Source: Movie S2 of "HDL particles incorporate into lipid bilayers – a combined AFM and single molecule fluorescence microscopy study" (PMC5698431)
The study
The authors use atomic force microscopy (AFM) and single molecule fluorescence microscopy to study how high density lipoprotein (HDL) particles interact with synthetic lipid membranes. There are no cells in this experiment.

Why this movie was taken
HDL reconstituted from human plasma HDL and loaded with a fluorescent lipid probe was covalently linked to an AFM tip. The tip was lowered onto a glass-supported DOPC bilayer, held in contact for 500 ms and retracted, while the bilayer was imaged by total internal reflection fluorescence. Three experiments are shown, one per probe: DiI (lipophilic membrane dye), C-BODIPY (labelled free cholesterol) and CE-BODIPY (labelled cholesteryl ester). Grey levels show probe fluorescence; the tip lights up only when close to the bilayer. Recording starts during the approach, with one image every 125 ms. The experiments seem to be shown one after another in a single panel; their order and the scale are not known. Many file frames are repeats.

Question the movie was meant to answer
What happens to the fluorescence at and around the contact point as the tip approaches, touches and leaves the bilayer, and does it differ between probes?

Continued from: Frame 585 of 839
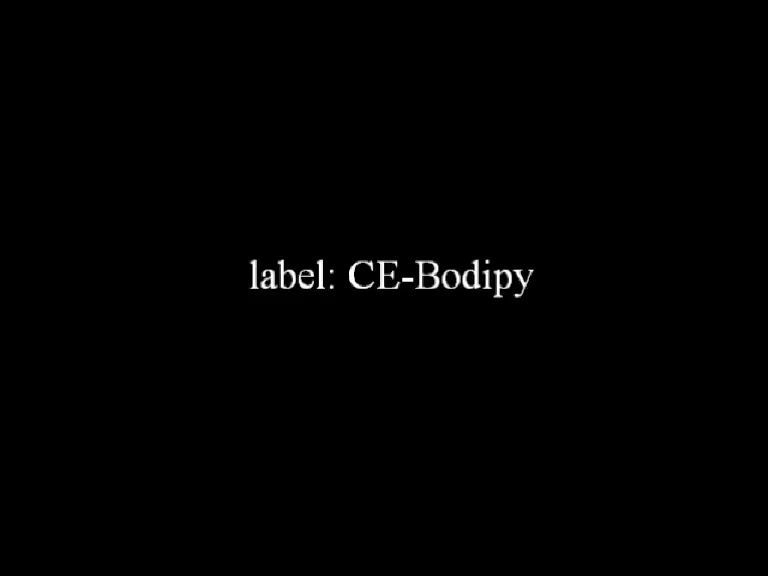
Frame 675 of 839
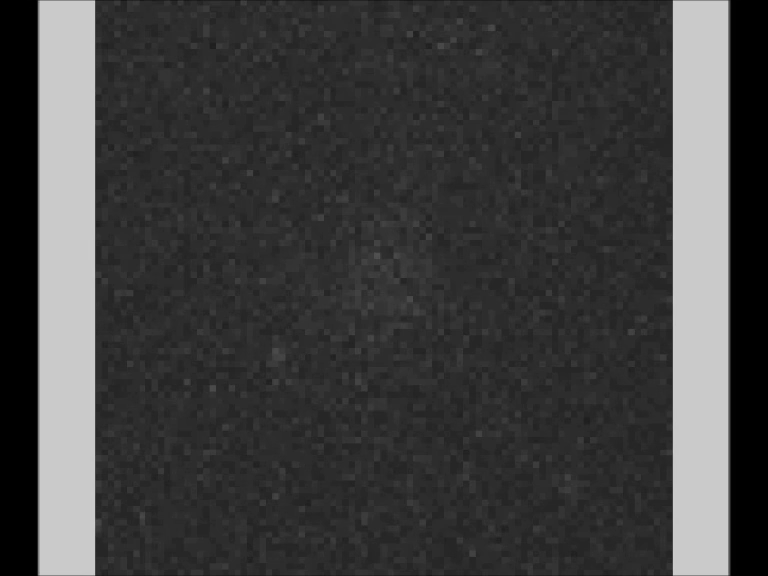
The CE-BODIPY experiment has begun, and HDL has not visibly delivered any cholesteryl ester: the DOPC bilayer is almost empty of probe, with only one or two doubtful faint spots, no compact source and no cloud of separate spots.

A weak, broad glow does lie near the middle of the membrane. It is too wide and smooth to be a single probe in the bilayer, so it is probably out-of-focus light from the tip, carrying labelled HDL and scattering some of the excitation, while still above most of the evanescent field. Uneven illumination could look similar, and a dilute deposit from earlier contact cannot be excluded from one image. If the glow is the tip, a compact spot should soon sharpen there.

The signal barely exceeds camera noise, so only a fairly strong source or bright individual probes will be convincing. A weak later response could reflect poor detection as well as little transfer.

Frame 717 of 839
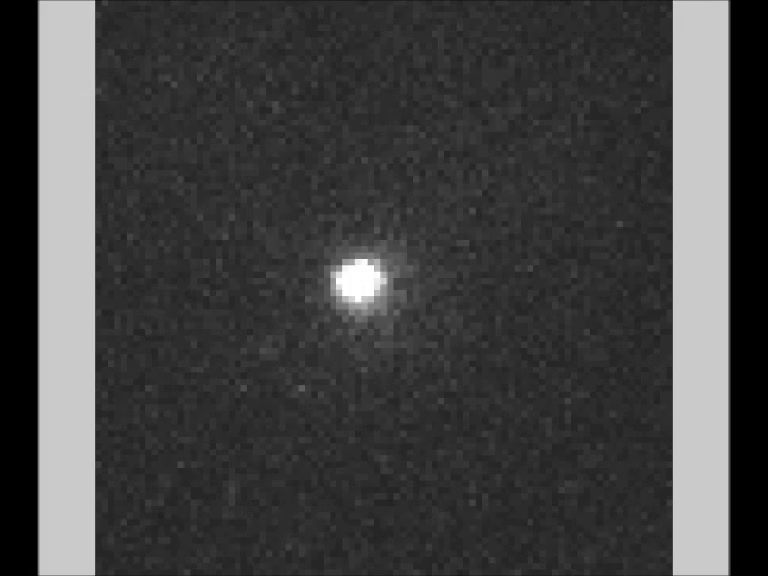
HDL carrying CE-BODIPY is being lowered onto the bilayer, and its labelled cholesteryl ester still appears to be held at the tip. The broad glow contracted while it brightened, gently at first and then steeply over the last images, ending as a round, saturated spot. Lipid spreading in DOPC would do the opposite, so my reading of the glow as the approaching, defocused tip is now well supported, and a deposit from earlier contact is unlikely. The late steep rise fits the particle coming into focus and entering the evanescent field, whose strength climbs exponentially toward the glass.

Contact itself cannot be pinpointed, but no lobes or cloud of mobile spots surround the source. The smooth remaining halo is probably light from label higher on the tip. Saturation could hide early transfer at the centre. The source is bright enough that gross underloading is no concern, although single probes may still be hard to detect. A faint spot away from contact lingered through most images, probably a pinned probe or impurity.

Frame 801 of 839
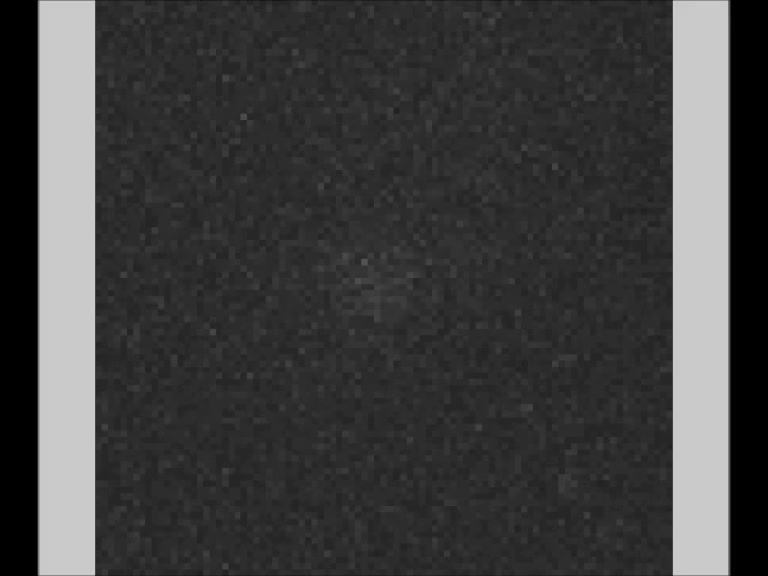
HDL is pressed close to the bilayer and then lifted off with its cholesteryl ester apparently still aboard. The CE-BODIPY source first brightened slightly further, peaking within about half a second, and stayed compact and saturated for nearly 2 s in this interval. It then dimmed smoothly over about a second, losing its sharp centre and ending as a faint, broad glow. This is close to a slower reversal of the approach and fits the tip leaving the evanescent field and focus; bleaching alone would dim the spot without broadening it.

No ragged patch or crowd of mobile spots formed at any point, unlike with DiI and C-BODIPY, although the source stayed lit for a time comparable to DiI's. The ester was therefore probably held in the HDL core, while the surface-located lipids could pass into DOPC.

Single probes were detectable. One spot flashed close to the contact for one image near peak brightness, and another flashed much farther away in the next; the gap is several times the usual step of a single lipid seen in the DiI bilayer, so they were probably two probes, not one moving outward. The nearer might be a rare escaped ester. The faint spot near the contact that was there before touch also brightened for a few images and then faded, so it did not come from this contact. Contact itself is not directly visible, so its timing and firmness remain inferred.

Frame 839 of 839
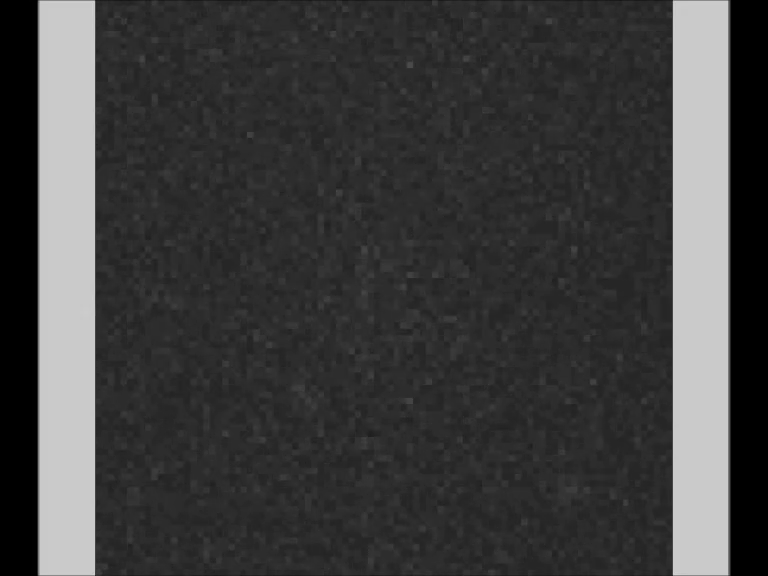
HDL has withdrawn, and the DOPC bilayer is left almost as empty of cholesteryl ester as before the approach. The broad CE-BODIPY glow faded smoothly into the background over about a second, ending below its level at the start of the recording, without breaking into separate spots, as expected of label rising with the tip beyond the evanescent field.

Only a few isolated spots appear. One flashed for a single image at the contact point soon after the tip had withdrawn and may be an ester left behind, or a stray probe. Another, far from the contact, keeps flickering at the same site, as it has since before contact, so it is probably a pinned dye or impurity. A few escaped esters cannot be excluded, but nothing resembles the earlier clouds.

Across the three recordings, DiI and C-BODIPY passed into the membrane by contact alone, while CE-BODIPY apparently stayed with the particle. The simplest explanation is that HDL's surface lipids can merge with the bilayer while its core stays closed. One contact per probe, with unseen force and particle number, cannot exclude a weaker touch in this last experiment.

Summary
HDL carries amphiphilic lipids in a surface monolayer around a core of cholesteryl ester. A tip brought it against a fluid, protein-free DOPC bilayer, so transfer could occur only by contact. Each recorded image fills three file frames (125 ms), and a card names each probe.

With DiI, the bilayer held sparse spots (frame 91). Contact produced a bright patch (by 121), then a widening halo of mobile probes (145). Signal kept rising for over 2 s until the source was lost (165-171); the delivered lipid then thinned by diffusion and mainly bleaching until 309.

C-BODIPY started from a nearly empty bilayer (403). A compact spot stood at the contact for over a second (417-455) before cholesterol probe began to spread (457-471). A larger release followed (535-549), and after the source disappeared (573-577) single mobile probes remained (583).

With CE-BODIPY, a defocused glow sharpened into a compact spot (675-717), peaked near 725, then dimmed and broadened again (759-801), leaving the bilayer almost empty (839). HDL probably passed on surface lipid while keeping its core ester.

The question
The behaviour differs clearly between probes, but the reason is inferred. All three brighten at the contact point as the tip approaches. With DiI (109-169) and C-BODIPY (457-571), fluorescence spreads into a patch of mobile spots that outlasts the source, for nearly 6 s with DiI but only about half a second with C-BODIPY before its recording ends. This shows lipid left in the bilayer. With CE-BODIPY, the spot stays compact and fades as a smooth glow, without a comparable cloud (717-839), although it was saturated for about 2 s. The label therefore apparently leaves with the tip.

Touch and retraction are not marked: every source stays lit longer than the nominal 500 ms hold, and saturation hides the centre. One contact per probe, with unknown force and particle number, cannot exclude a weaker touch for CE-BODIPY.

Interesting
First, C-BODIPY escaped in two phases, a modest steady leak and then a signal that roughly doubled in about 0.7 s (535-549). HDL's surface might first exchange single molecules and later merge with the bilayer, a second particle might have engaged, or only the second phase was the commanded contact. I am fairly sure of the two phases, but not of the cause. Synchronised force and fluorescence records with one particle per tip, across many contacts, would test it.

Second, DiI's source broke up over about three images (165-171), whereas a compact C-BODIPY core vanished within one (571-573). HDL may give up nearly all of one lipid but retain some of another, perhaps in its core. Confidence is low, since the difference is two images. Unsaturated imaging and a second touch with the same tip on fresh bilayer would measure retained label.

Third, single spots flashed close to the CE-BODIPY contact at peak brightness (725) and at the contact just after withdrawal (803). A little ester dissolved in HDL's surface may escape, or these were stray probes, since a few spots were present before contact too. Confidence is low. Counting and tracking spots over repeated contacts, against unlabelled-HDL tips and no-contact controls, would decide.

